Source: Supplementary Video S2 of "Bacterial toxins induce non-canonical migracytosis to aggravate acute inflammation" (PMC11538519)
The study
The authors study how bacterial toxins that act on small GTPases, mainly Clostridioides difficile toxin TcdB3, affect mammalian cells in culture and in mice.

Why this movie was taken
It follows the liver of a living, anaesthetised mouse given TcdB3 (0.6 µg/kg) into the abdomen. Imaging began about one hour after injection, on a spinning-disk confocal microscope. The mice were males aged 8–12 weeks; the genotype is not given for this movie, presumably wild type. Red is CD31-PE, labelling liver sinusoidal endothelial cells; green is WGA-AF488, a lectin that binds cell-surface sugars and labels WGA-high cells; yellow is red-green overlap. The caption also lists cyan F4/80-APC for Kupffer cells, but no cyan is evident in the first and last frames. Images were taken every 3 min for 147 min. The printed clock runs 0:00:00 to 0:00:49, so it seems to advance one second per 3 min image. The file may hold more than one clip or repeat; this is unsure. Scale bar 5 µm.

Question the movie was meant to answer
Do the labelled cells in the liver change in brightness, shape or surroundings over time after the toxin, and if so, how and where?

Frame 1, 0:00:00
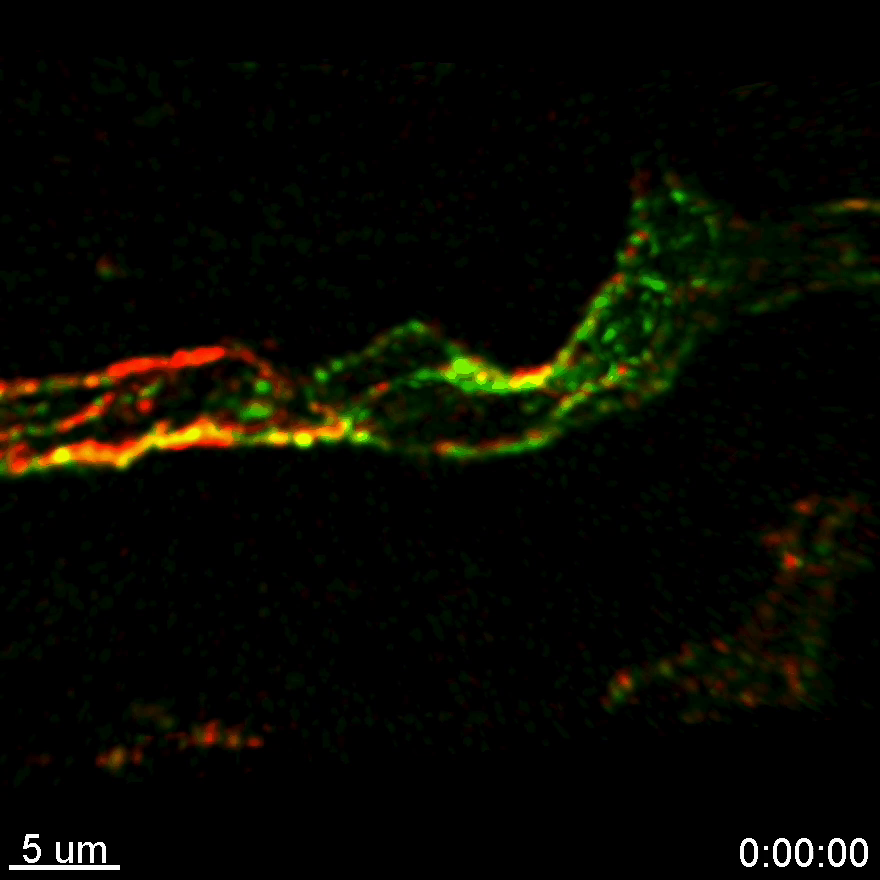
Liver sinusoids are narrow capillaries running between plates of hepatocytes, the probable occupants of the unlabelled space here. Sinusoidal endothelial cells form their thin, normally fenestrated wall, letting plasma reach hepatocytes while holding blood cells inside. CD31 marks the endothelial membrane; WGA binds sialic acid and N-acetylglucosamine sugars, so it reports the glycocalyx and other sugar-rich surfaces rather than one cell type.

TcdB enters cells by endocytosis and glucosylates small GTPases, locking them inactive. TcdB3, the form from strain 1470 (PMC7842947), modifies Rac but spares RhoA, so cultured cells round up and lose adhesions without a general loss of filamentous actin (PMC3564072). Such variants also act on Ras-family GTPases and leave filopodia-like processes on rounding, detaching cells (PMC4690124). The movie asks whether the vessel lining and WGA-high cells hold their shape.

About an hour after injection, the main sinusoid still has two recognisable walls, a few micrometres apart, so no gross collapse is evident. The lining is uneven: CD31 dominates along one stretch, while WGA dominates toward the bend, where a fine speckled mesh probably represents a WGA-high cell or wall cut en face. WGA-lined strands and puncta also cross the lumen, perhaps cell processes, adherent cells or folded endothelium. A fainter neighbouring vessel is probably caught obliquely. Without a pre-toxin frame, existing irregularity cannot be attributed to TcdB3.

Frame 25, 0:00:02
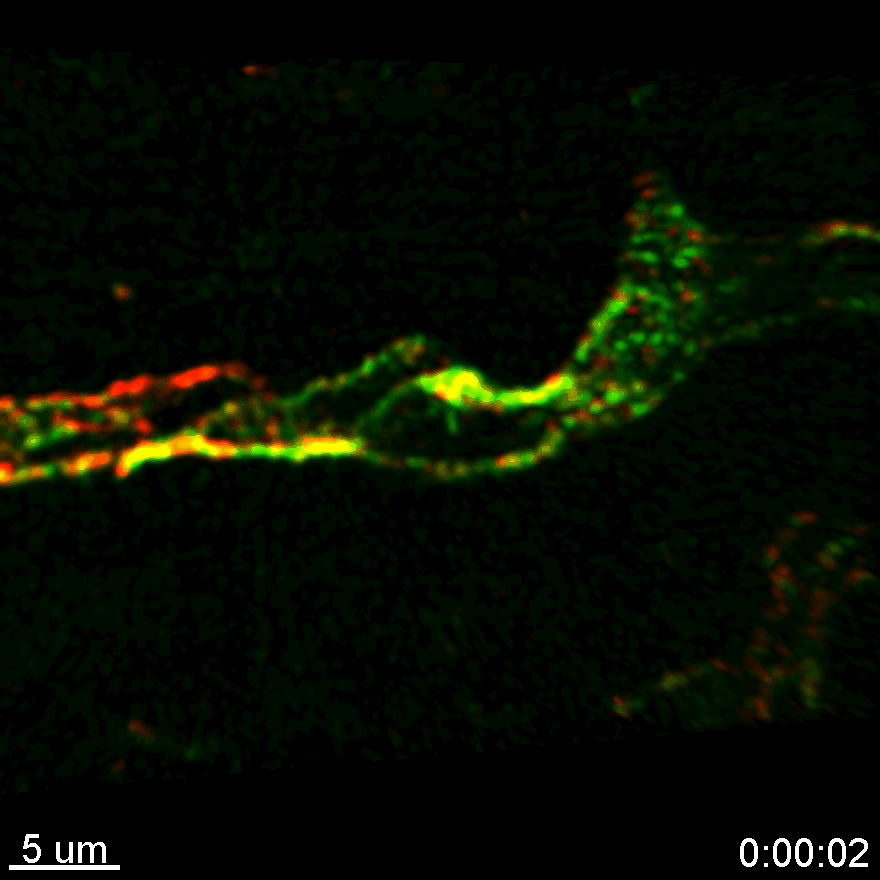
Over about six minutes (two 3-min images), the sinusoid keeps its course, its width and both walls, so the endothelial tube is not collapsing or visibly breaking. The clearest change is on the inner wall of the bend, where mixed label gathers into a compact CD31–WGA knot about 2 µm across, beside a band that turns from patchy to continuous overlap. Endothelial membrane there may be folding up or gaining accessible WGA-binding sugars, or a WGA-high cell or platelet may be pressed against it. Continued lectin binding or a slight focal shift could contribute, and the neighbouring vessel's dimming favours some focal change.

Along the straight stretch, CD31 becomes thinner and more beaded on one wall, while the opposite wall shifts from CD31-dominated to strong overlap. Inside the lumen, a CD31-rich oblique strand gives way to puncta, and a short WGA-lined projection now extends inward from the knot. Such mobility fits cell processes or loosely attached cells, but two images cannot establish a toxin response.

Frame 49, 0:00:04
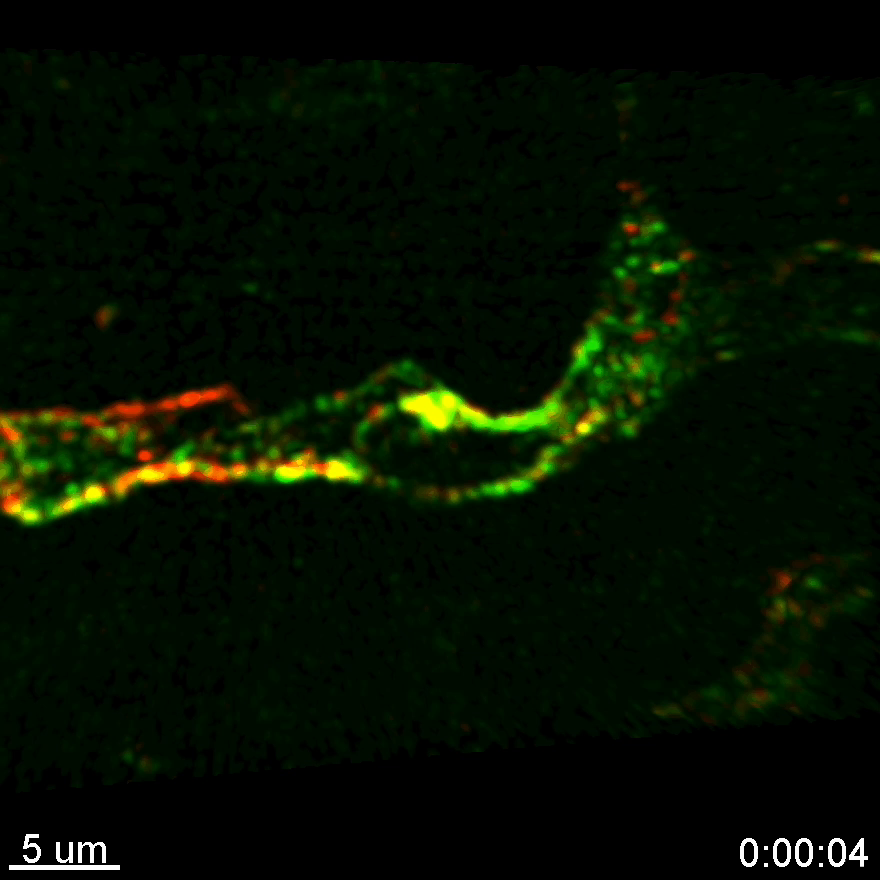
The endothelial tube stays open over these six minutes, and the CD31–WGA knot on the inner wall of the bend persists and brightens, so it is not a passing cell. It stays about 2 µm across in both images while its overlap with the adjoining wall band spreads. That is too small for a whole leukocyte; folded endothelium or an adherent platelet, which carries CD31 and sugar-rich glycoproteins, is a plausible guess. A thin arc still runs from the knot to the opposite wall, enclosing an oval dark space, while the short inward projection has gone, so that was transient.

Along the straight stretch, the wall that looked like a continuous overlap band is now patchy, with CD31-rich segments again, so the earlier shift toward overlap was not a steady trend. At its far end the sinusoid appears wider and speckled, perhaps wall grazed en face. The neighbouring vessel briefly filled with WGA signal, then dimmed, again implicating focus. Progressive toxin damage is not yet demonstrated.

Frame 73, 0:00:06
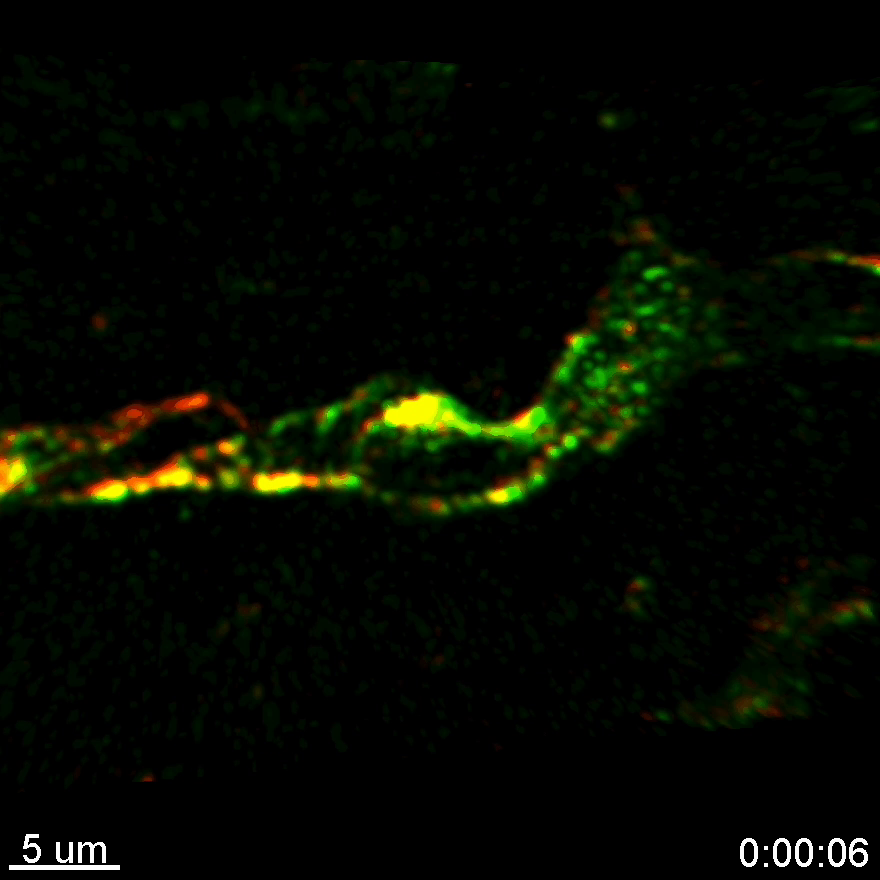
The sinusoid stays open, but its straight stretch is remodelling or being caught at a slightly different depth. The far end, wide and speckled before, narrows from roughly 5 to 3 µm, mostly within the first 3 min, and a compact CD31–WGA cluster then appears there. The earlier widening was therefore transient, which fits a grazed wall or a brief bulge better than lasting dilation.

The wall opposite the CD31-rich one resolves into thick overlap segments separated by weak label, and a beaded strand lifts from it into the lumen. Folding endothelium or an adherent cell process could produce this; label gaps alone do not prove holes. The CD31-rich wall persists, with its tip still hooking inward, perhaps at an endothelial cell margin or a fold.

At the bend, the membrane knot has held for two more images and is slightly longer, about 3 µm, favouring something attached over passing material. Lower background here makes brightness comparisons unreliable, and nothing yet ties these changes to GTPase inactivation.

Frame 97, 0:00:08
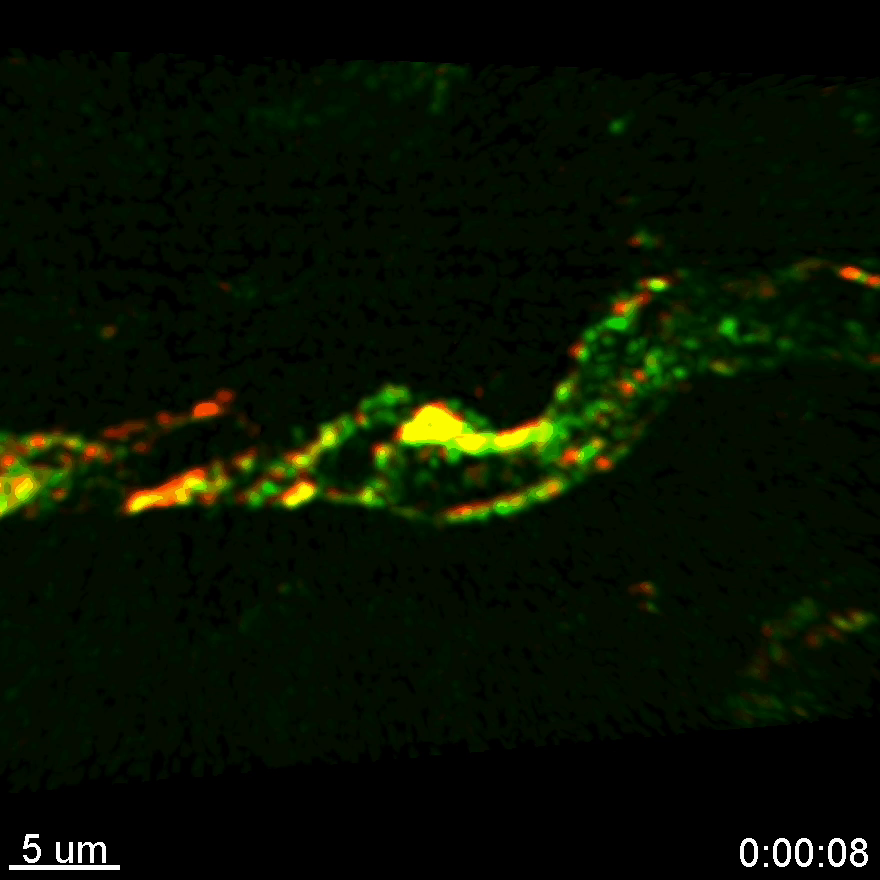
The sinusoid stays open, and its clearest change is inside the tube, where the straight stretch meets the bend. Over these two images, the loose WGA-lined strands there draw into a continuous beaded strand carrying both labels, running obliquely from one wall to the other. With the older arc beside the knot, it now bounds a dark pocket about 2–3 µm across. A folded endothelial sheet, a cell process, or the outline of an unlabelled part of a cell could each produce this.

The wall beneath loses much of its thick overlap: one segment shrinks to a short spot while its neighbour stays CD31-rich. The facing CD31-rich wall also thins, so label is becoming patchier on both sides, though breaks in the endothelium are not shown.

The knot persists, and overlap along the adjoining inner wall thickens, supporting stable attachment or folding. At the bend, the speckled mesh separates into clearer walls while speckle extends beyond it, probably through a depth change. A toxin effect remains unproven.

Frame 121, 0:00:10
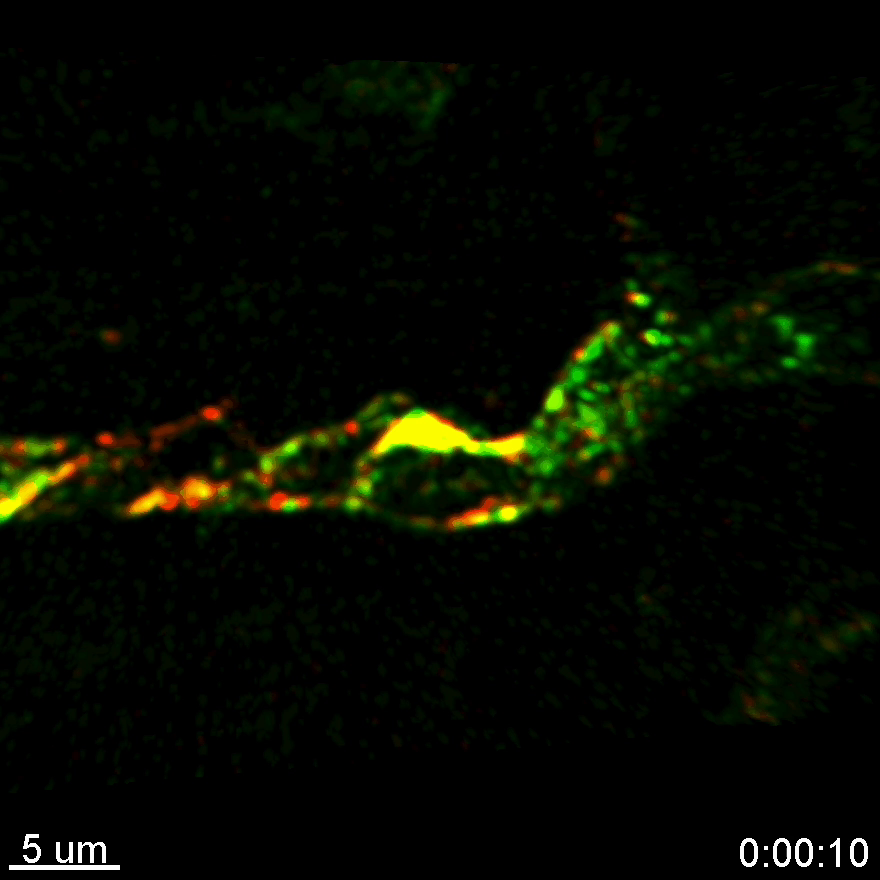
The membrane knot is becoming part of a larger structure, while the sinusoid stays open. Over these two images the knot stretches into a wedge about 4 µm long, and its tapered end now runs smoothly into the arc across the lumen. Together with the opposite wall, they outline an oval about 8 by 3–4 µm with only faint speckle inside. This weakens my earlier dismissal of a leukocyte on size: the knot could be the sugar- and CD31-rich cap of a cell squeezed in the tube, although a bulging endothelial cell body or folded wall would look similar.

Next to it, the oblique strand draws away from the arc, lengthening the dark pocket from 2–3 to about 4 µm, so that strand is mobile or flexible rather than a fixed partition.

At the bend, the outer wall's labelled stretch shortens and the mesh looks speckled again, so last interval's clearer walls did not last. Lower background in the latest image could hide weak label, so endothelial breaks or a toxin effect remain unproven.

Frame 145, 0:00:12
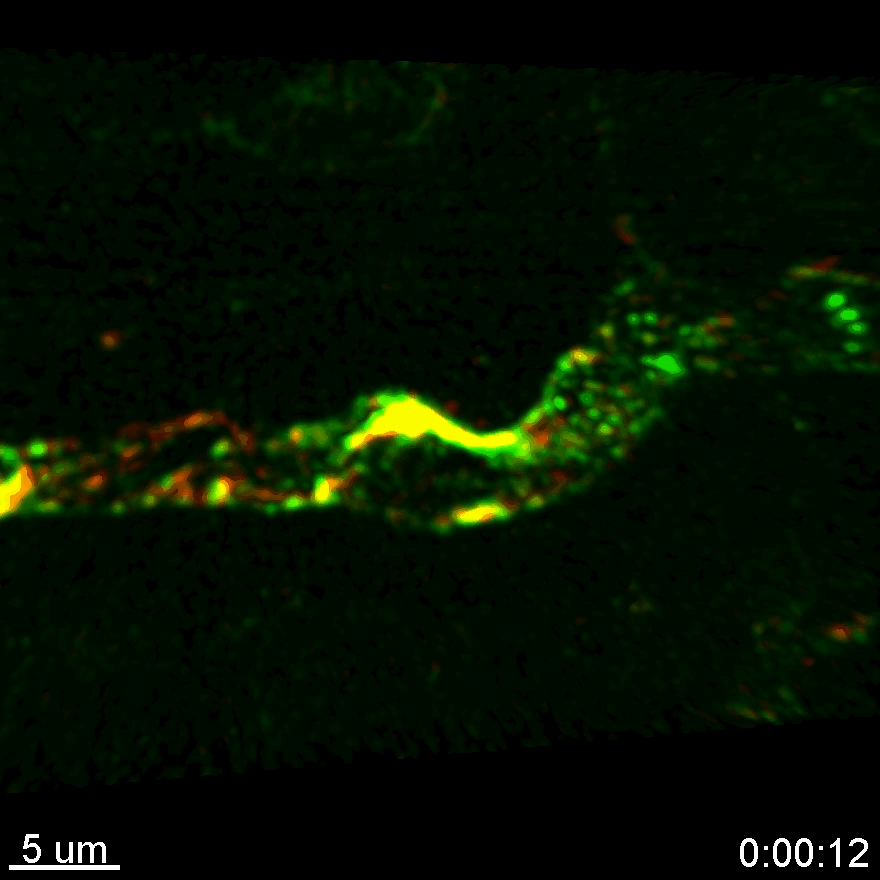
The membrane spanning the sinusoid's lumen reorganises, and the straight stretch upstream begins to lose its endothelial label. The arc that closed off one side of the oval first leans away from it, its foot sliding roughly 1–1.5 µm along the opposite wall, then largely breaks up in the second 3-min step, leaving a compact CD31–WGA spot near that foot. The knot meanwhile lies flatter, joining the overlap band on the inner wall into one stretch about 8 µm long. This weakens my idea of a cell filling the oval: a persistent fold or thickening of endothelium, or a cell spread along it, now fits better, though a tilted section could also open the outline.

Upstream, CD31 drops by at least a quarter: the CD31-rich wall thins although its inward hook becomes clearer, and the facing wall's thick overlap splits into small patches. The inner-wall band does not dim, so uniform bleaching is a poor explanation; wall leaving the focal plane or membrane being drawn away are both possible.

Beyond the bend, diffuse WGA label gives way to a row of separate puncta, possibly vesicles or membrane clusters. Higher background and a tilted field make small position changes unreliable; no progressive toxin injury is established.

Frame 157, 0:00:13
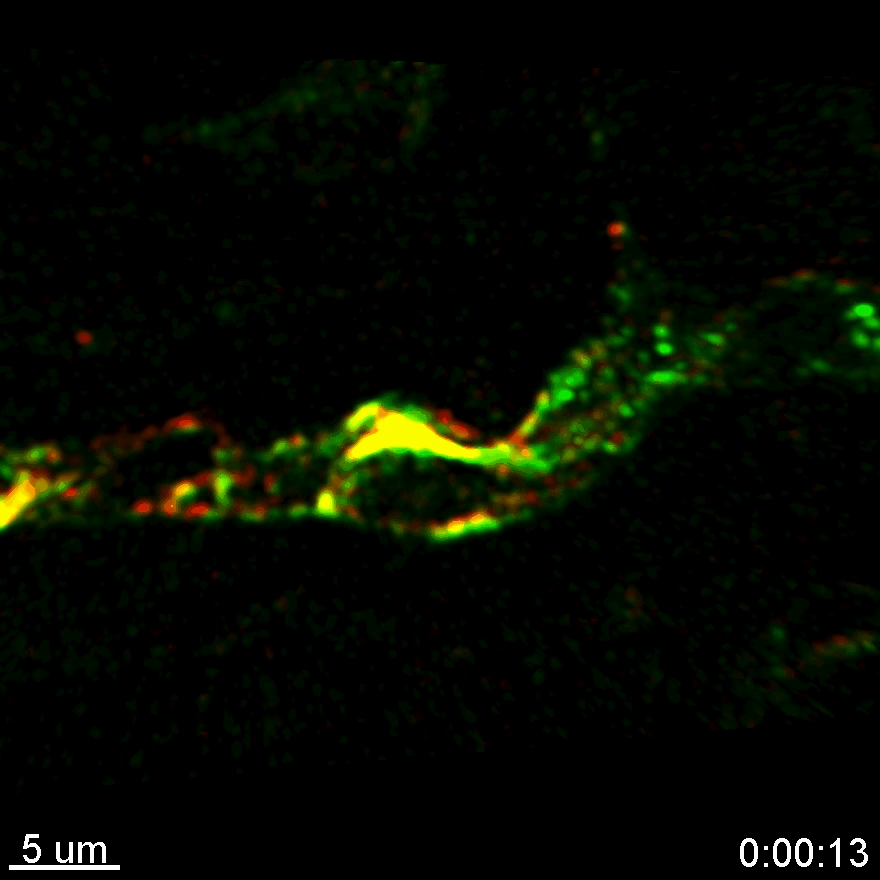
The band on the inner wall now looks like a separate layer lying against the lining rather than a thickening of it. In this single 3-min step, a short CD31–WGA segment and a CD31-rich strip appear on its hepatocyte side, partly separated from the band by weaker label. The arc to the opposite wall is also traceable again, restoring an outline of about 8 by 4 µm with faint speckle inside. My last note leaned too far toward a simple fold: the arc's break-up was temporary or a focus effect, and a cell lodged or spread in the tube is again plausible. A double-layered endothelial fold could look the same.

The band's tapered end shifts from strong overlap to mostly WGA, while its thick part stays. At the bend, the mesh gives way to a sharper inner wall, as it has before without lasting. Along the straight stretch, the hooked CD31-rich wall and patchy facing wall now frame a clearer dark pocket. The lower background sharpens all these edges, and the sinusoid remains open, with no progressive injury evident.

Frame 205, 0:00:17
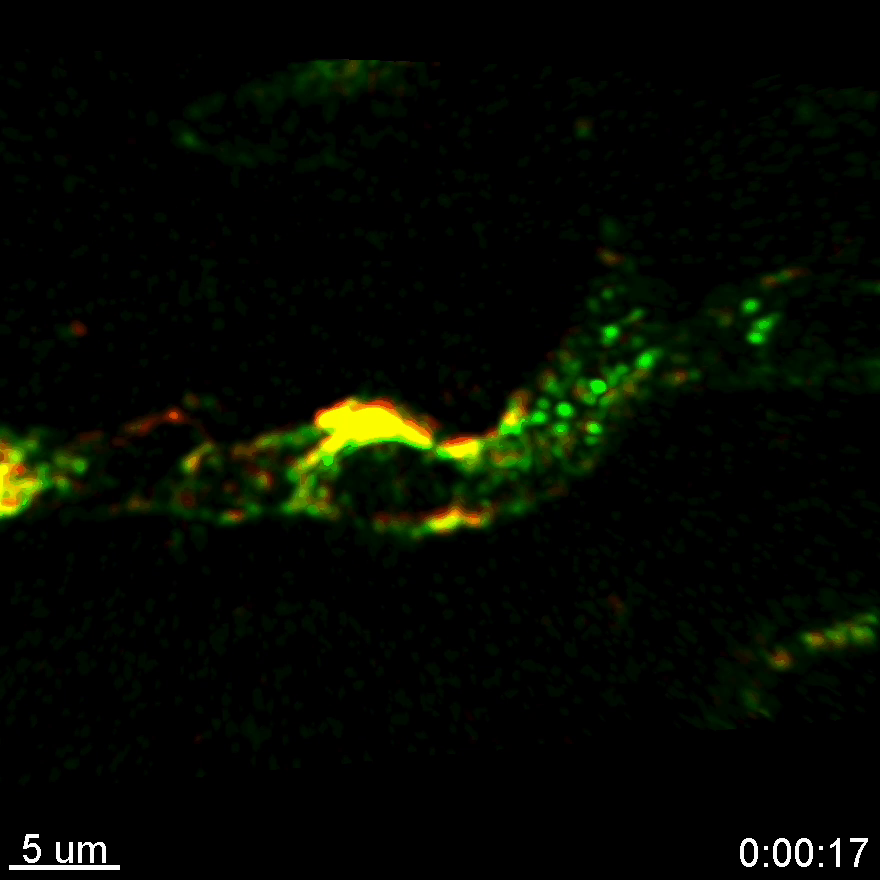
The membrane layers on the inner wall of the bend condense over these 12 minutes, while the straight stretch upstream loses more than half its CD31. Two inner-wall layers are still separable midway, but in the last two 3-min steps they merge into a wedge, then a dome about 5 by 2 µm, and the tapered end becomes a separate short segment. Folding endothelium or a rounding attached cell could do this; toxin-driven loss of adhesion is possible but untested. The arc blurs once and returns thicker, so the oval, now about 7 by 3.5 µm, is a lasting structure.

Upstream, the facing wall loses its CD31-rich patches, the hook fades then returns faintly, and about 2 µm near the far-end cluster carries little label. The dome stays bright and the neighbouring vessel's CD31 rises over the same minutes, so bleaching does not explain this; wall slipping out of focus still could.

At the bend, the sharper inner wall is again lost, and rounder WGA puncta, mostly under 1 µm, stand out within the mesh, recurring through the interval. Sinusoidal endothelium is highly endocytic (PMC7396565), so these may be vesicles carrying lectin-bound glycoproteins, though surface clusters or shed vesicles would look alike.

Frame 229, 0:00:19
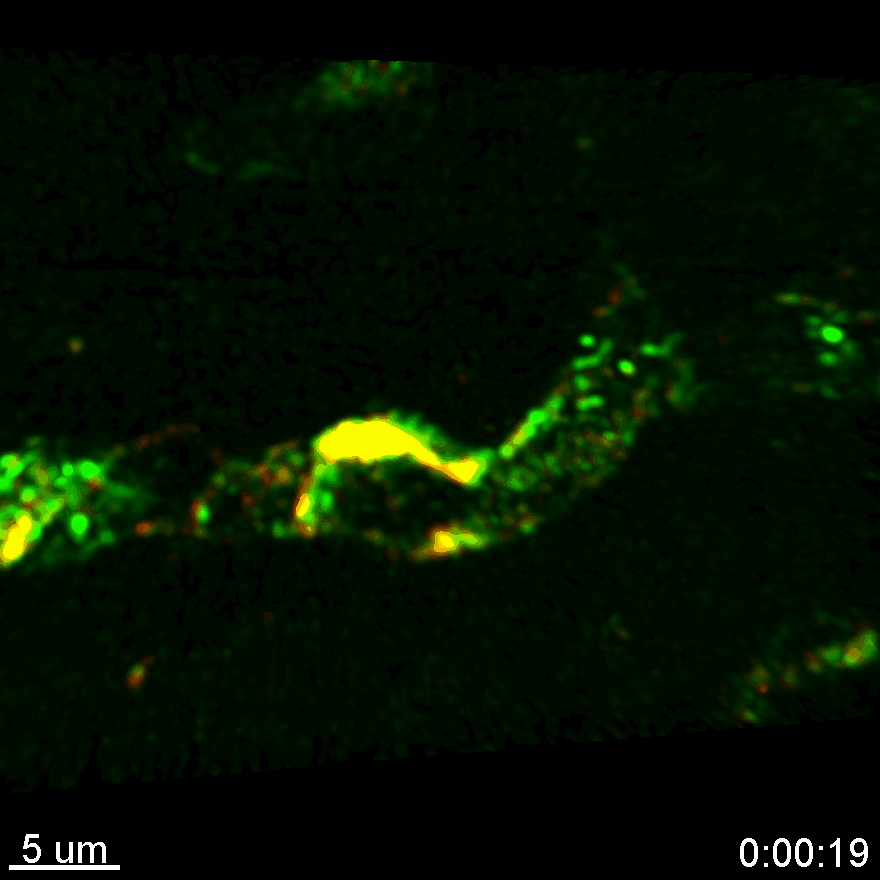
The sinusoid stays open, and the dome on the inner wall re-extends instead of rounding up further. In the first 3 min its detached tapered end rejoins, making a continuous wedge about 7.5 µm long that holds into the next image. This weakens my last note's suggestion of condensation by a rounding cell: the separation was temporary. The arc sharpens into a short, steep CD31–WGA strut, so the oval keeps roughly its size; a lodged cell or a lasting endothelial fold both still fit.

The far-end cluster changes most. Its overlap gathers into an oblique wedge, then a WGA-rich mesh with round puncta spreads about 2–3 µm along the vessel as the section widens to about 5 µm. A WGA-high cell may be moving or spreading here, but this end widened before and reversed, so a grazed wall is equally likely.

At the bend, the puncta first mark its far edge, then WGA forms a cleaner inner-wall line. Puncta relocate between images, fitting vesicle traffic or depth change. The higher final background limits comparison of faint walls.

